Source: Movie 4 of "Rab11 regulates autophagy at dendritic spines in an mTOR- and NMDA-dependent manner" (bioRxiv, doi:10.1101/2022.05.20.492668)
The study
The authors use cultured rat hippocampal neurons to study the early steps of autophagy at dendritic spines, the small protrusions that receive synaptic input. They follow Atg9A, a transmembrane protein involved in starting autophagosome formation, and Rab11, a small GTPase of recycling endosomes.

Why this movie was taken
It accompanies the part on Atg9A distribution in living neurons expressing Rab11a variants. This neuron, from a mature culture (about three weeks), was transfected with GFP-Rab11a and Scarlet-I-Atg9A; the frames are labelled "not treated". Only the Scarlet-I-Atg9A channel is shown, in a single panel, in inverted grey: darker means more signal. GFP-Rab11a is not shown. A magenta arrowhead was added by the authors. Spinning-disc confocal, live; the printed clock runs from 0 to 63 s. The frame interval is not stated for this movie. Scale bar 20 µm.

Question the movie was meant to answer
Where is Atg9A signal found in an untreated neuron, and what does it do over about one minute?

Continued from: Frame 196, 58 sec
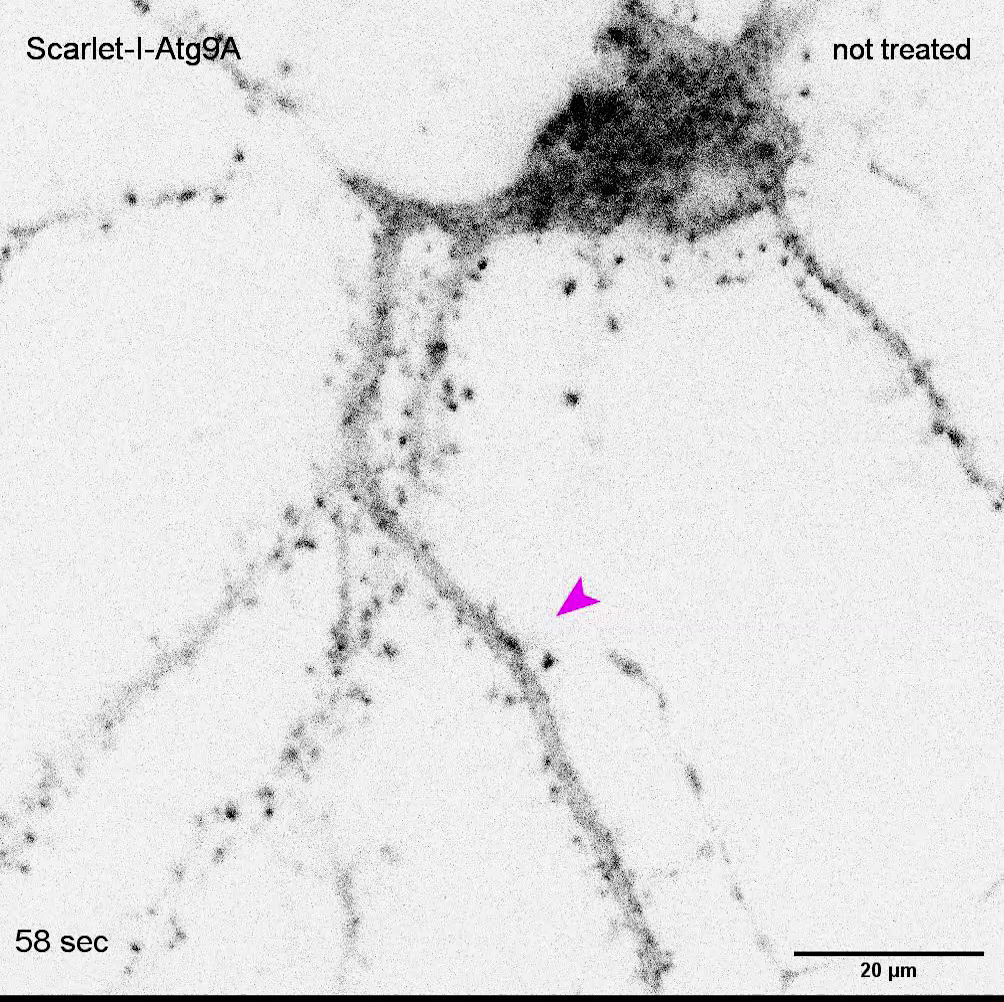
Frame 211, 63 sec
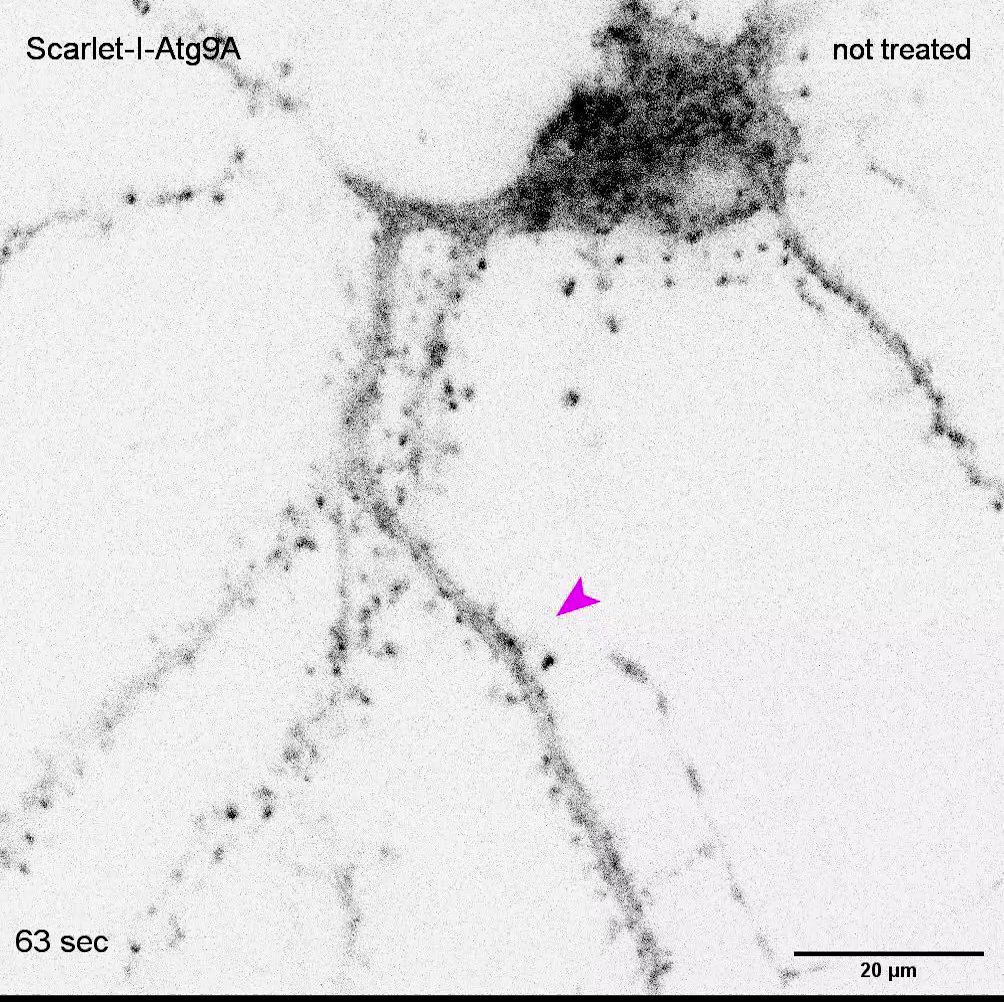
The neuron ends the minute with most lateral Atg9A still in place but with a strong new concentration in the shaft beside the arrowhead. That spot, at the base of the emptied protrusion, stays put and remains dense, so Atg9A membrane is retained there for now, probably by a stalled or clustered set of endosomes. The emptied site does not refill. The dense punctum next to it stays separate from the shaft, and the isolated puncta below the soma and the cluster beside the primary dendrite hold position. Its fainter neighbour across the shaft does not recover. The soma stays the richest pool, sparing a pale oval that is probably the nucleus.

At rest, then, Atg9A appears to occupy a large somatic pool, a shaft pool with mobile and pausing carriers, and local compartments, many probably in spines, that mostly stay but can release membrane within seconds. A resident store that exchanges with nearby shaft endosomes could supply local autophagy without fresh delivery from the soma. This movie does not show autophagosome formation, so that use remains a guess.

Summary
The neuron keeps Atg9A in three places. The soma is the richest pool, probably Golgi and endosomes. The dendritic shafts carry a continuous signal of unresolved membranes with denser spots, and discrete puncta lie within or beside the shafts, many at spine-like distances. Elsewhere, Atg9A vesicles help seed autophagosomes. Most lateral puncta stay within about half a micrometre for 63 s, so their membrane is probably confined or tethered. One does not: at the arrowhead tip, an Atg9A punctum about 1.5 µm from the shaft slides down its stalk and joins the shaft between about 5 and 7 s, at roughly 0.7 µm/s, and the site stays nearly empty. GFP-Rab11a makes the same move in the companion recording, so this is probably a recycling endosome leaving a spine.

The shaft beside it then changes. Discrete Atg9A spots appear from about 20 s, two of them converge between 40 and 47 s, and a dense spot builds at the base of the vacated protrusion from about 53 s. The patch at the dendritic branch is present from the start and only slowly weakens. The shaft leading to the arrowhead and the nuclear outline become clearer while several lateral puncta fade gradually; slow focus drift, with some bleaching, explains these better than loss of Atg9A.

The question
Answered in part. In this untreated neuron, Atg9A occupies the soma, dendritic shafts and discrete puncta, many at probable spine positions, with others in a thin process that could be an axon. Over a minute most puncta stay put, but Atg9A is mobile too: one carrier leaves a probable spine within 2 s, and shaft spots shuffle over 1 to 2 µm. The 5 to 7 s frames show the exit best; 31, 42, 47 and 58 s show the shaft gathering. One clear exit cannot give a rate, and no entry into a spine is seen. Small carriers merge in the shaft and focus drifts. Spine identity and autophagy cannot be judged without a spine marker and an autophagosome marker, and overexpression may affect distribution.

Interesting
1. Atg9A builds up in the shaft at the base of the protrusion it left. Actin patches in dendrites, some at the base of spines, stall lysosomes [PMC6669925], so recycling endosomes could be trapped the same way. I am confident of the build-up, less so of its cause, and the departed carrier cannot be followed into it. Photoactivating Atg9A in single spines, with an actin marker, would test both.

2. Neighbouring lateral sites behave differently: one releases its Atg9A while the dense punctum beside it, about 2.5 µm away, stays for the whole minute. In the companion recording the one that leaves carries Rab11a alongside Atg9A, whereas the one that stays has little Rab11a for its Atg9A. Rab11a endosomes may be the exchangeable fraction and other membrane the retained one; two puncta make this a guess. Comparing dwell times of puncta with and without Rab11a would test it.

3. Elongated Atg9A spots stay in place, widely spaced, along the thin process, while membrane inside them rearranges over about a micrometre. They could be presynaptic boutons or stalled carriers. I am confident the spots persist but unsure of the compartment. Synaptophysin and an axon initial segment marker would test this.

4. The soma contains ring-like Atg9A profiles with pale centres, clearest at 0 s, including one near the base of the dendrite leaving its far side. They could be enlarged endosomes, perhaps promoted by Rab11a or Atg9A overexpression, or smaller membranes crowded around an organelle. Confidence is low. Endogenously tagged Atg9A, imaged at super-resolution with endosome and lysosome markers, would decide.

